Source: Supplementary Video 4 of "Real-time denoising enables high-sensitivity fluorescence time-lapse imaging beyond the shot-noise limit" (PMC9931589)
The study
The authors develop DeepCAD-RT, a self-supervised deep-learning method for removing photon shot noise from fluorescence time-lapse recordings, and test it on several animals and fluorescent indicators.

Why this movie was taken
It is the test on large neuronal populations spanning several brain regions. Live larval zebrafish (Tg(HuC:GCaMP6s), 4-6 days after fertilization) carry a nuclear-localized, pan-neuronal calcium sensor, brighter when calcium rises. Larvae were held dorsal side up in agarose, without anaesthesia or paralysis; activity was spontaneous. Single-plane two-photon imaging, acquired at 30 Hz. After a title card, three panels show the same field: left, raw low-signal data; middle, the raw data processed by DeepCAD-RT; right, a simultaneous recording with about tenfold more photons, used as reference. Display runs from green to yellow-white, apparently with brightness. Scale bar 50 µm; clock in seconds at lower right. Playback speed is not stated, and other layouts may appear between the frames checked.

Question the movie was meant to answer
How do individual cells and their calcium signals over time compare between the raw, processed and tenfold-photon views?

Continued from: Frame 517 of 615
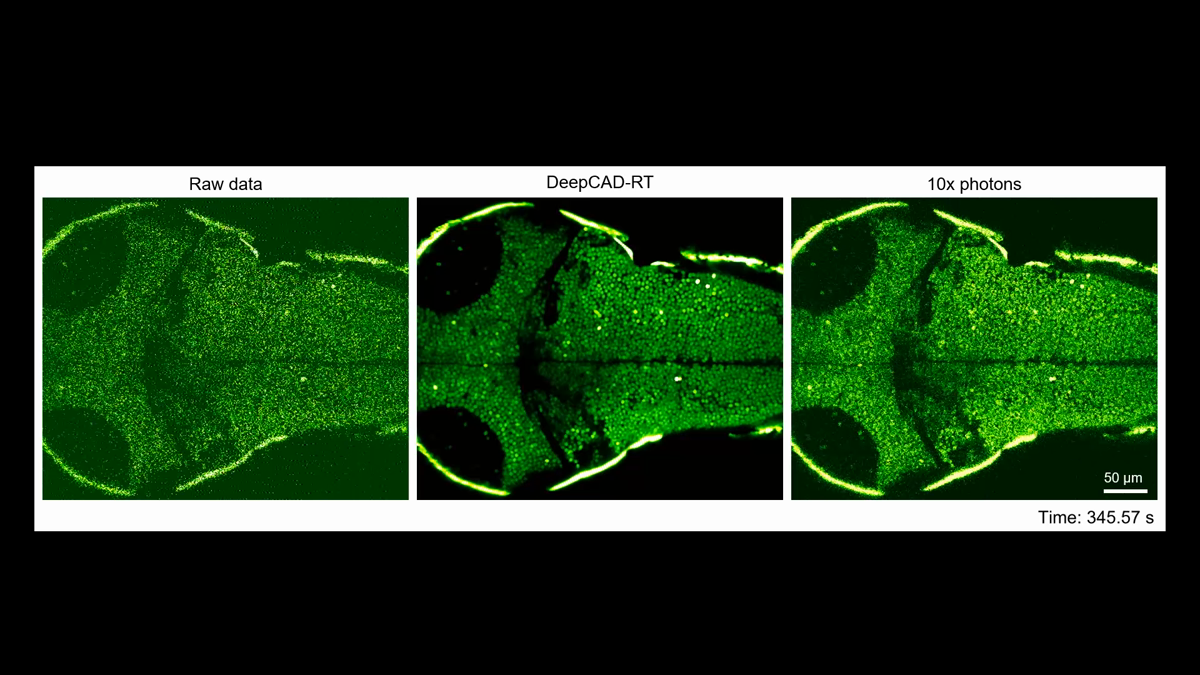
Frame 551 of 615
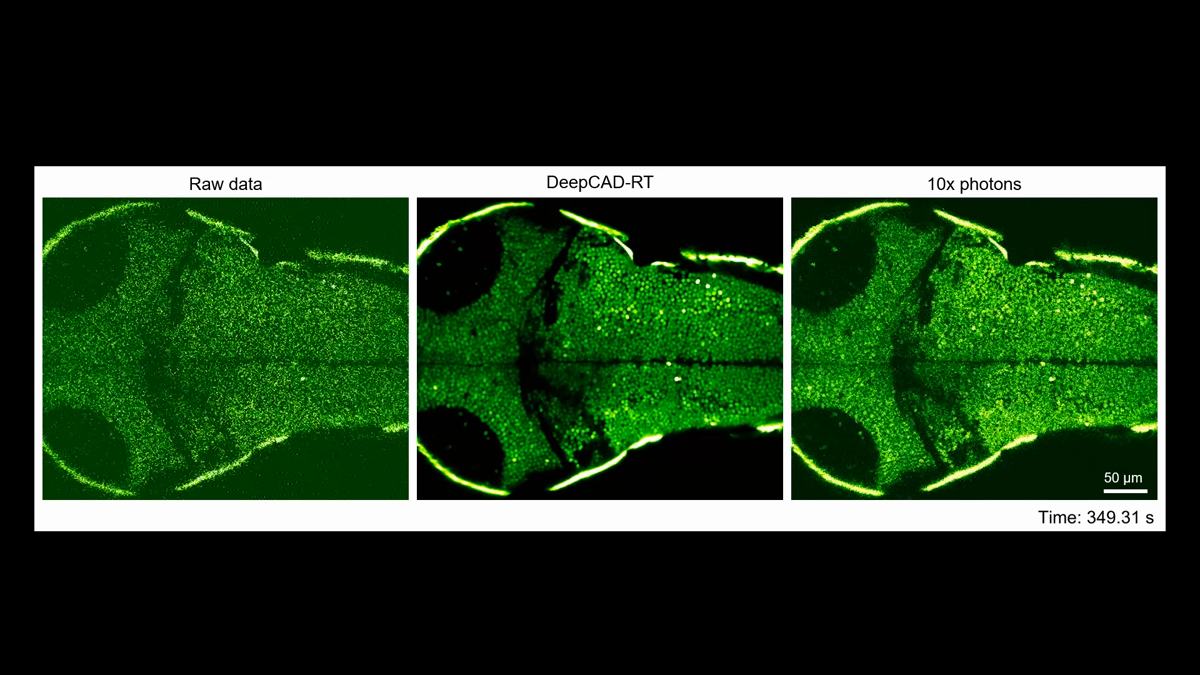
Many hindbrain neurons on both sides of the midline have just begun a shared burst, the broadest event so far. Between 348.64 and 349.31 s, scattered nuclei brighten across the hindbrain in both the DeepCAD-RT and tenfold-photon views, including most of the bilateral cells that fired near 331 s, while the tectum shows no matching rise. In the raw data few of these responders can be picked out individually.

A neuron at the hindbrain midline leads: already modestly raised, its nucleus jumps at about 348.0 s, roughly a second before most of the others. That order does not show that it drives them.

The body also moves. At about 348.7 s the skin beside the rear hindbrain, opposite the lateral pair, thickens and brightens in all three views, while a fainter strand beside it dims. Skin elsewhere moves much less. Bilateral hindbrain recruitment with a caudal shift fits a swim attempt or body bend, although the tail is not seen. A slight depth change could contribute near that skin; a decay over seconds in the same nuclei would favour calcium. The lateral pair stays bright.

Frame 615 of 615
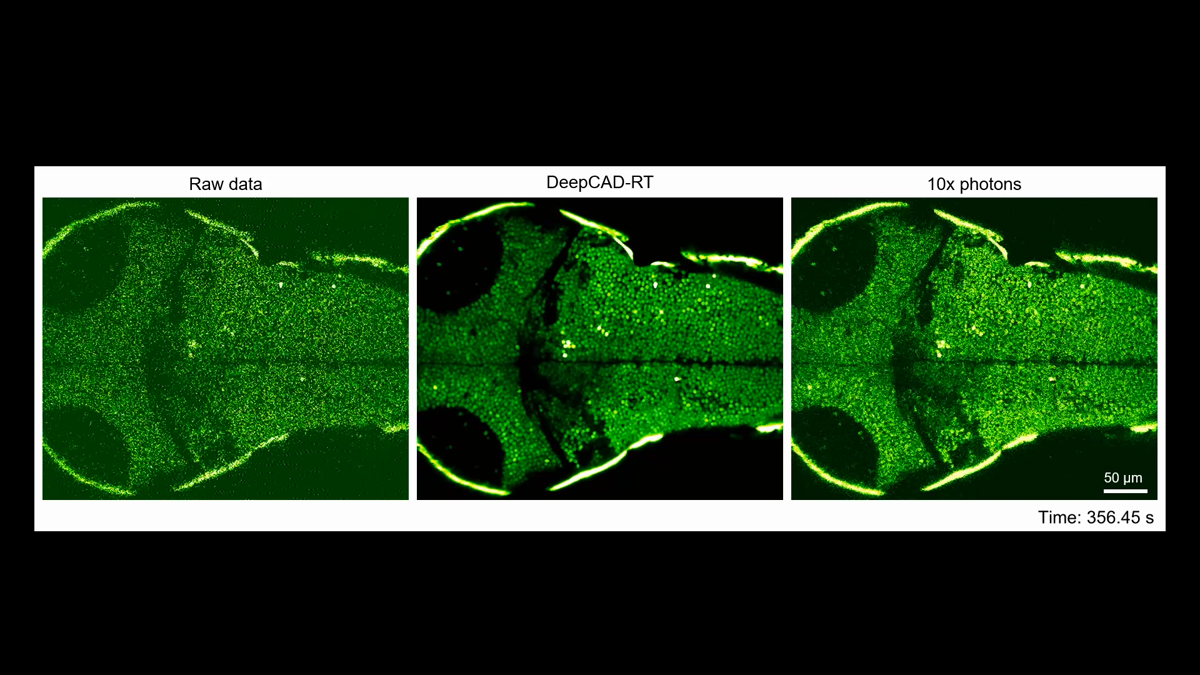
The hindbrain burst unfolds as local groups with their own time courses. By 350.38 s two compact clusters at mirrored places in the anterior hindbrain, each nearly 60 µm from the midline, have brightened. They stay strong until about 353 s, then fade to much weaker signal by 356.45 s, as expected when firing stops. Their near-joint activity suggests commissural coupling or shared drive. A one-sided group just behind the boundary, beside the midline, begins rising near 350.4 s and stays bright to the end. Another lateral nucleus rises from about 351.4 s. The midline neuron that led is fading by about 351.6 s.

The caudal skin shift peaks from about 350.7 to 353.8 s, then partly reverses, probably a held bend or strain. Rear hindbrain nuclei show mixed rises and dips, so focus change may contribute there; the third neighbour of the long-lasting pair dims and partly recovers. One pair member instead keeps fading as the skin returns, more like calcium clearing. The anterior clusters' staggered onsets and decays also favour calcium.

DeepCAD-RT and the tenfold-photon reference show the same clusters and timing; the raw view shows the brightest but loses most single cells.

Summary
In this larva, most neurons carry nuclear GCaMP6s, so firing appears as brightening of compact nuclei, while neuropil, probably including the tectal neuropil, stays dark. From 301.73 to 356.45 s, separate local events appear against a mostly steady population. A lateral hindbrain pair rises as the movie fades in, by about 303 s, and stays bright for some 45 s; one member then fades. About thirteen tectal neurons on one side fire together near 309 s, and a midline-adjacent tectal neuron fades between 313 and 319 s. Near 331 s about fourteen hindbrain neurons, on both sides, fire briefly. Two adjacent anterior hindbrain neurons rise near 336-337 s and fade by about 346 s. From 348.64 s, hindbrain neurons on both sides brighten without a matching tectal rise; two mirrored clusters stay strong until about 353 s, and a one-sided group behind the probable midbrain-hindbrain boundary remains bright at the end. Caudal skin shifts during this last burst and partly returns, so the fish probably moved; staggered onsets and decays still favour calcium in the anterior clusters.

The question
The movie answers it well for bright cells and partly for dim ones. For the 60 most active nuclei, brightness over time in DeepCAD-RT follows the tenfold-photon view closely (median correlation 0.92), against 0.64 for raw data; for the next 140 it is 0.68 against 0.29. In the late burst (frames 551, 615), DeepCAD-RT and the reference reach half-rise together, within about 0.2 s. Matching events include the tectal assembly (213), bilateral hindbrain event and anterior pair (441, 517). Raw data show the brightest responders but hide most individual cells, including a neighbour of the lateral pair (365). Agreement argues against invented cells, but not by itself against movement. Dim cells remain weakly tested because the reference has its own noise; amplitudes are distorted by the display, and DeepCAD-RT renders dim tissue darker.

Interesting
1. The lateral pair stays bright far longer than the anterior pair, which falls within seconds. It may fire persistently, as caudal hindbrain eye-position neurons do in other work (PMC6936144), or hold chronically raised calcium. One member's late fade argues against permanent calcium overload in that cell. I am sure of the plateau, unsure of its cause. Eye tracking with electrical or voltage recording would help.

2. Most cells of the brief bilateral event near 331 s (11 of 15) rejoin the larger burst near 349 s, but only the second accompanies a skin shift. The same ensemble may carry weak and strong motor drive, with movement following only the strong one. A hindbrain midline neuron, raised from about 343 s, jumps at 348.0 s, about a second before the wider recruitment. Confidence in recurrence and order is fairly good, in causation low; focus change near the moving skin may add false responders. Repeated events with tail recording, then activating or ablating the midline cell, would test this.

3. Anterior hindbrain neurons fire on one side near 336 s and again, behind the boundary, from about 350 s. In other work, a turning region in rhombomeres 2-3 biases swim direction (PMC4841782). The one-sidedness is clear in this plane, but head roll could hide partners and the link to turning is speculative. Volumetric imaging with fictive-turn recording would test both.

